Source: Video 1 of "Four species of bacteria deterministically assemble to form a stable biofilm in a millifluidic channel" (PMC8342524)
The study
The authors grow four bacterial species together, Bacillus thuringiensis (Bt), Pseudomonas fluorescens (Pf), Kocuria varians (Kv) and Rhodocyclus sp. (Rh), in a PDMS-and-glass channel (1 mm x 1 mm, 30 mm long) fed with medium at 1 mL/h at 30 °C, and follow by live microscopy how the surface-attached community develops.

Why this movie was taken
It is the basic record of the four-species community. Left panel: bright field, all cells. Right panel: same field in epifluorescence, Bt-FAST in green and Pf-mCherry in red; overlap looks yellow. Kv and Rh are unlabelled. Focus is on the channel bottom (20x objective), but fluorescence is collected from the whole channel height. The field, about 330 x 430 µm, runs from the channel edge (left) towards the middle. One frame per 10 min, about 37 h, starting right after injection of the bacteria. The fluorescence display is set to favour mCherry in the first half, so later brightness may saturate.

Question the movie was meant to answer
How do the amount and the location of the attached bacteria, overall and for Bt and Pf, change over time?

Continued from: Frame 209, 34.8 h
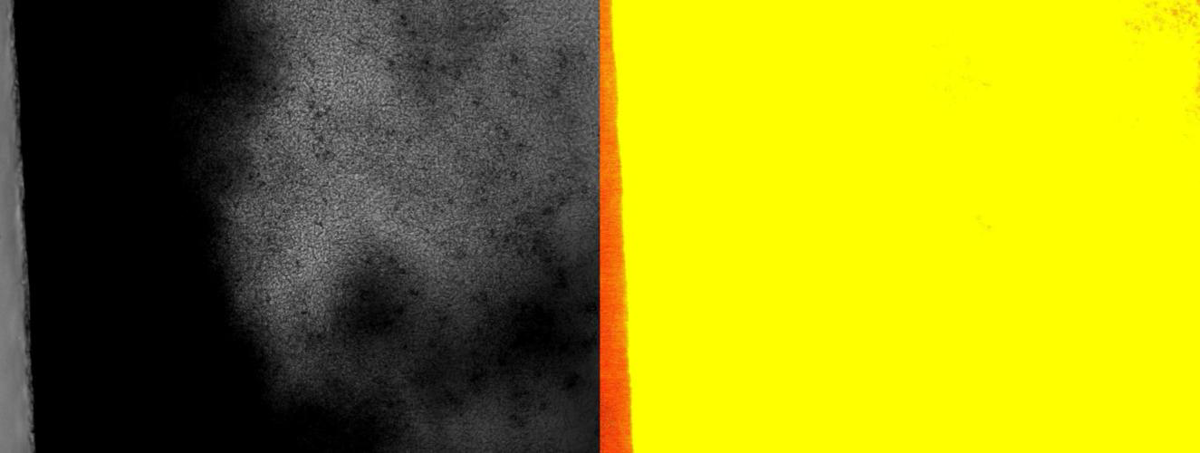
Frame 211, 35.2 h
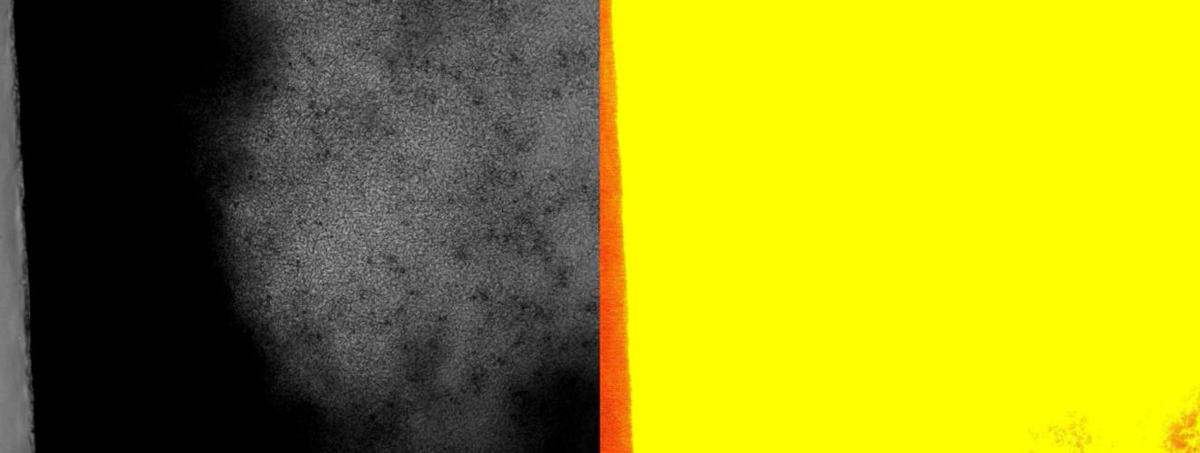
The mid-channel is trading loose biofilm within minutes, while the attached layer beneath barely changes. The lobes shading the floor at 34.8 h are gone by 35.0 h, and Bt-poor gaps reopen between the same anchored clusters. That confirms they were transient material above the floor, since neither growth nor death could add and remove so much Bt and Pf this fast.

By 35.2 h another blurred mass darkens the mid-channel corner, and Bt signal rises over about two fifths of the field, closing nearly all the gaps. This time Pf barely rises, so the material is Bt-rich and unlike the Pf-bearing lobes of 34.8 h: the film is shedding pieces of different composition. The match with bright field is imperfect, since the strongest remaining gap lies under the shadow while gaps close where bright field darkens little. The material may have moved between the two exposures, or the dark mass may contain little Bt while thinner Bt-bearing material lies elsewhere. Shadow alone is therefore a poor measure of Bt.

The wall belt holds at roughly 130–170 µm along most of its length, so secure biomass remains there and at the old anchors. Pf toward mid-channel stays at its reduced level; inside the belt it is saturated and unreadable.

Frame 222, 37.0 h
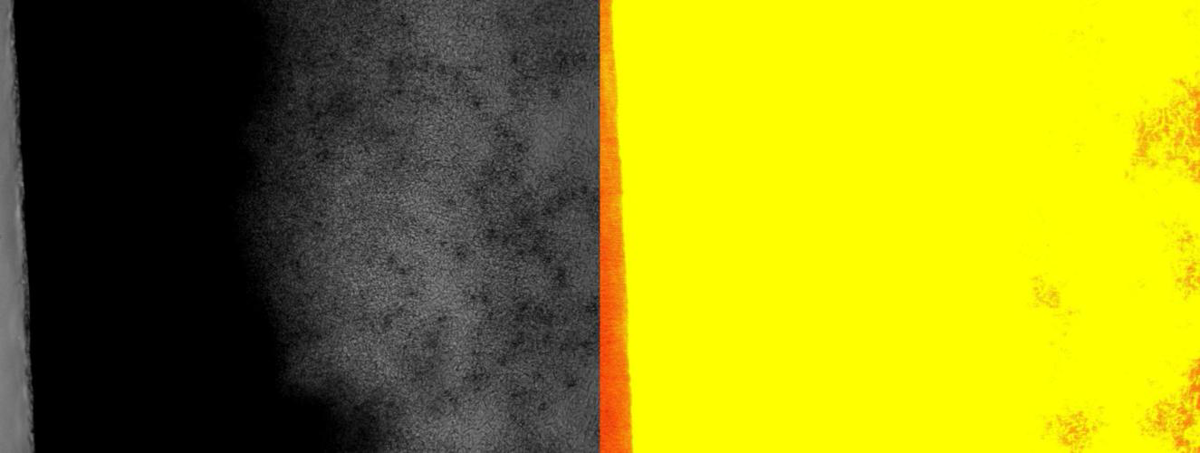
The community ends with Bt-bearing biomass creeping outward again from the side wall, while mid-channel keeps its anchored clusters. The mass in the mid-channel corner has gone by 35.5 h and Bt-poor gaps reopen, confirming it was transient. The gaps then mostly shrink until 36.7 h, the innermost closing first, and widen slightly by 37.0 h.

Over the same period the near-opaque belt advances gradually by about 20–30 µm along much of its length, to roughly 160–180 µm wide, and dense Bt signal reaches about 270 µm from the wall. This steadiness fits growth or cell capture better than arrival of a single clump. The cell carpet beside the belt dims until 36.7 h, then partly clears, so its upper layer is probably still loose.

Pf recovers only slightly toward mid-channel after 35.5 h and stays about 15–20% below its 31.1 h signal, but rises just outside the belt, so it takes part in the outward creep. Thus attached biomass ends thickest at the wall as a mixed Bt–Pf bank, with Bt widespread and the old clusters still anchored. Pf within the belt is saturated, mCherry may under-report it where oxygen is short, and Kv and Rh are unlabelled.

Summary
Flow removes unattached cells within minutes, so this community persists by attaching, growing and probably recapturing drifting cells. At 0 h, scattered Bt rods outnumber Pf. By 4 h Pf forms fixed, probably clonal microcolonies, while Bt spreads as a mobile mesh and gathers into asters around unlabelled dots, probably Kv, that were there at seeding. From about 4 h biomass builds fastest toward the side wall, where less shear and oxygen through PDMS may help. Pf becomes diffuse, partly above the floor, rises until 11 h, then pauses. Bt's wall-side population peaks at about 9 h, falls by more than half by 13.7 h, then regrows around surviving patches into a continuous bank by 23.1 h, as Pf doubles. Later, thickening alternates with loss: the bank retreats at 25.8–26.5 h, recovers by 31.1 h as a mixed Bt–Pf film, and partly retreats near 33 h. Cohesive masses repeatedly lodge over the floor and leave. Anchored clusters persist, and the near-opaque wall belt reaches roughly 160–180 µm by 37 h.

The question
The movie answers much of this when read with a less sensitive display of the same recording. Total attached biomass rises, unevenly and with reversals, and becomes thickest at the wall: compare bright field at 0, 7.5, 23.1, 31.1 and 37.0 h. Bt moves from scattered rods to mesh and asters, drops temporarily (9–13.7 h), then forms a wall-side bank that spreads toward mid-channel. Pf goes from single cells to microcolonies by 4 h, then diffuse spread by 7.5–9 h. Its signal plateaus at 11–13.7 h, dips slightly, about doubles from 18.4 to 23.1 h, fills the wall bank by 31.1 h, and falls about 30% toward mid-channel by 34.5 h. Both signals eventually saturate inside the bank, light from all heights mixes attached cells with material above the floor, and mCherry may lag where oxygen is short. Kv and Rh amounts cannot be read.

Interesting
Bt asters form on seeded, unlabelled dots within 1–3 h and keep their positions to 37 h, through passing masses and wall-side losses. Bt alone makes no such stars early on. Kv may therefore be the anchor that lets Bt hold the floor and reseed. I am confident of the location and persistence, less sure that all dots are Kv or that clusters reseed. A labelled Kv, and the community without Kv, would test this.

Bt drops near the wall at 9–13.7 h, then recovers after about 16 h. A recording of Bt alone lacks this drop, so competition or oxygen and nutrient use by partners is plausible, but its film matured later. Cell loss is likely, since bright field loosens too; the cause is unknown. Bt–Pf cultures, viability dyes, effluent counts and oxygen sensing would separate these.

Large masses lodge and leave within minutes to about two hours, and differ in composition: Bt-rich at 14.7–15.6, 26.8–29 and 35.2 h, Pf-rich at 32.8 h, both species at 26.1 and 34.8 h. Detachment may therefore spread intact pieces from different parts of the film downstream. I am fairly sure they lie above the floor; their origin is a guess. Faster confocal imaging along the channel, with all four species labelled, would trace them.

